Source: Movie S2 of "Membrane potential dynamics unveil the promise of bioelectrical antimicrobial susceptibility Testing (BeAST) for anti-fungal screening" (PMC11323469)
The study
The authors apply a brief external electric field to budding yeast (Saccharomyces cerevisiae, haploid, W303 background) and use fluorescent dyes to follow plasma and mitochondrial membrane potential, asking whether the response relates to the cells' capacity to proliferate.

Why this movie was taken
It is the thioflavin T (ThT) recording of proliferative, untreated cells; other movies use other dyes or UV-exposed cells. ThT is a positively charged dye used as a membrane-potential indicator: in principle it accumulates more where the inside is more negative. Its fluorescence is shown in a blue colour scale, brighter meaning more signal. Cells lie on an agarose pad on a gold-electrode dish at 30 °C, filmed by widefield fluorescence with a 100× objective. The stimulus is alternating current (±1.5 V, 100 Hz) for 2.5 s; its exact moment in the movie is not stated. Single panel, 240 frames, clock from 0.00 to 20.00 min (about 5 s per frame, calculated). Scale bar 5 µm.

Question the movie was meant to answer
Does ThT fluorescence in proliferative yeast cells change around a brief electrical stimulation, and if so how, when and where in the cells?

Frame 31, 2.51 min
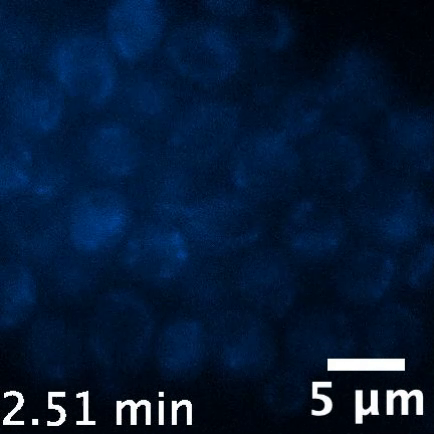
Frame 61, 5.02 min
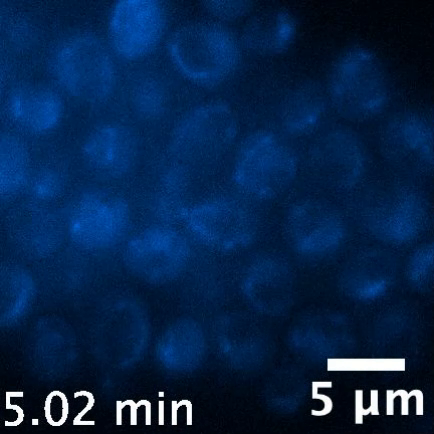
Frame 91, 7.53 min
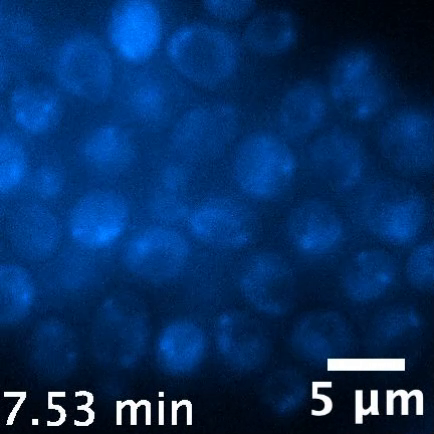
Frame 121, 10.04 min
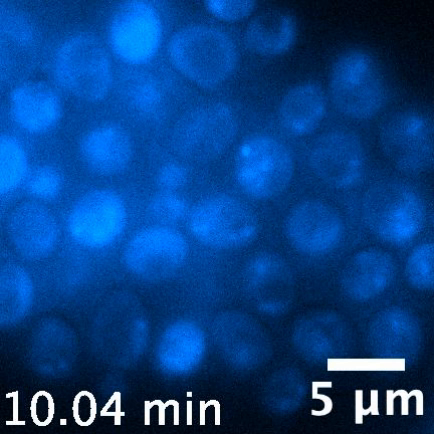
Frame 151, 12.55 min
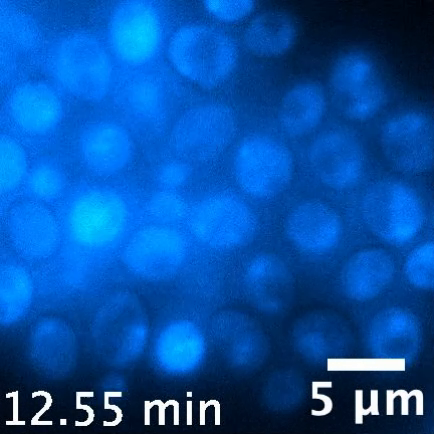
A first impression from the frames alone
Dye uptake accelerates for over ten minutes, which single-step loading at a fixed voltage would not do. Seen: after the shared dip near 0.84 min the cells brighten slowly, then faster until about 14 min, while the cell-free corner stays dark. Established: a cation entering one compartment at constant voltage, permeability and outside concentration loads fastest at first and then slows. Inference: something must change during the recording. Candidates are growing hyperpolarisation, rising permeability, failing efflux, more dye arriving through the pad, or release and unquenching of mitochondrial dye, possibly reinforced by the repeated light. The shape of the curve is therefore more informative than the fact that it rises.

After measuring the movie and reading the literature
Yeast dye signal speeds up, then slows
After a brief electric pulse, 30 of 32 yeast cells in one movie (24 of 32 after removing stray light) brightened with a dye slowly at first and faster several minutes later, a real curve shape that the paper already plots but does not discuss and whose cause this movie cannot show.

The tests that would settle the cause - a delayed pulse, fewer exposures, dye measured in the pad, voltage measured in the same cells - cannot be run on these movies. What follows is a confirmed curve shape and an inferred explanation.

Yeast cells given a short electric pulse brighten with the cationic dye ThT, and the brightening speeds up. On a scale checked to be linear, all 32 cells dip about 7% at 0.84 min. The mean rate climbs from 5.5 to 12.5 units per minute by 13.5-16.5 min, then eases to 9.8; 30 of 32 cells accelerate early. After subtracting the glow around each cell, 24 of 32 do and 8 do not. A single exponential is best in none of 32; a lag model is best in 24 raw and 17 haze-subtracted. The empty corner brightens as a fixed 8% of the cell signal, consistent with stray light.

The one other ThT movie agrees: four of four unirradiated groups away from the UV zone accelerate on its uncalibrated log colour scale. Of three groups bordering the zone, one clearly slows, one mostly slows and one is irregular, so the measurement can find the opposite shape.

The reader's inference is half right. Loading after one voltage step from equilibrium should be fastest first. Cells had been held 1-2 hours beforehand, but their signal was still drifting down before the pulse. Voltage, permeability or supply need not keep changing: a slow bright binding pool curves upward at constant voltage. Yet no toy model, including a voltage ramp, matched the observed slopes.

Growing hyperpolarisation is possible but strained, because DiBAC4(3), in other cells, levels off by about 3 min. Its early fall without a pulse weakens that comparison. Mitochondrial release is plausible, since uncoupling brightens ThT in yeast, but spot contrast fades gradually and a late rise persists with 40 uM CCCP. Light-driven entry has support in HeLa cells, but the nearly flat no-pulse control argues that light alone is insufficient. I favour a fast electrical event followed by slower dye handling; which step is untested.

The paper already shows the shape: Fig 2C and single-cell traces in Fig S3 are convex, described as gradual hyperpolarisation. Dye binding, quenching and multi-stage cation uptake in yeast are in print. What remains is a caution, from one movie and a second that agrees, that a 20-min ThT score may not be a plain voltage reading. Figs 1 and 4 and S8 and S10-S15 were not viewed as images; my calls are spent.

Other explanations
1) Growing hyperpolarisation (authors' 'gradual hyperpolarization'; about 0.25). For: pulse- and vitality-dependent. Against: DiBAC4(3) plateaus by about 3 min. Untested here.
2) Rising dye permeability or photosensitised entry (about 0.25). For: 1 of 3 UV-border groups in S4 clearly brightens early, the others partly; UV-damaged cells brighten with dyes of both charges; ThT plus 405 nm light depolarises HeLa mitochondria. Against: nearly flat no-pulse control, if exposures matched; authors say edge cells entered later.
3) Mitochondrial release/unquenching (about 0.2). For: TMRM falls at the pulse; uncoupling brightens ThT in yeast; spot contrast falls 0.055 to 0.024. Against: absolute texture rises 1.4 to 4.4 and contrast declines gradually rather than at the pulse; a late rise persists with 40 uM CCCP; toy release model is concave.
4) Slow bright binding sites (about 0.2). For: lag fits in 24/32 raw, 17/32 haze-subtracted. Against: not measured; toy model too weak.
5) Display scale or haze alone (under 0.1): 24/32 still accelerate after haze subtraction and the authors' plots are convex.
6) More dye arriving through the pad (under 0.1): corner is explained by stray light; not measured directly.
7) ThT photo-enhancement (under 0.05): reported at 488 nm excitation, slight bleaching at 458 nm; here 438/24 nm.

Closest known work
Nearest: PMC11323469 (opened; source), same curve already plotted; left as new is only the remark that its shape and timing do not match DiBAC4(3).
PMC6511025 (opened, passages; same group, bacteria): same 2.5 s pulse, ThT rise assigned to K+ efflux and scored at 30 s, much faster.
PMC10532974 (opened, passages; yeast including W303): ThT traces settle about 1 min after dye addition; mitochondrial quenching and binding are known confounders. No pulse.
PMC6791849 (opened, passages; yeast): TPP+ uptake has a 3-5 min delay then about 2 h slow uptake, wall-limited; a strong field removes the delay. Far stronger fields, other dye.
PMC10679866 (opened, passages; HeLa): ThT model with binding and photosensitisation. No pulse, no yeast.
PMC11496653 (opened, passages; stained tissue and cells): photo-enhancement at 488 nm.
PMC12298307 (not opened; title and opening only).

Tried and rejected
Colour scale as cause: rejected by density continuity at the blue knee. Haze as sole cause: rejected, though it cuts accelerating cells from 30/32 to 24/32. Independent dye rise in the pad: corner fits as 8% of cell signal, not a direct measurement. TMRM movie as kinetic control: rejected, since the cell-free pad also falls from about 53 to 0 and the display is clipped. Toy models: none matched the data. Not tested: focus drift, matched light dose of the no-pulse control. Two failed scripts were rerun.

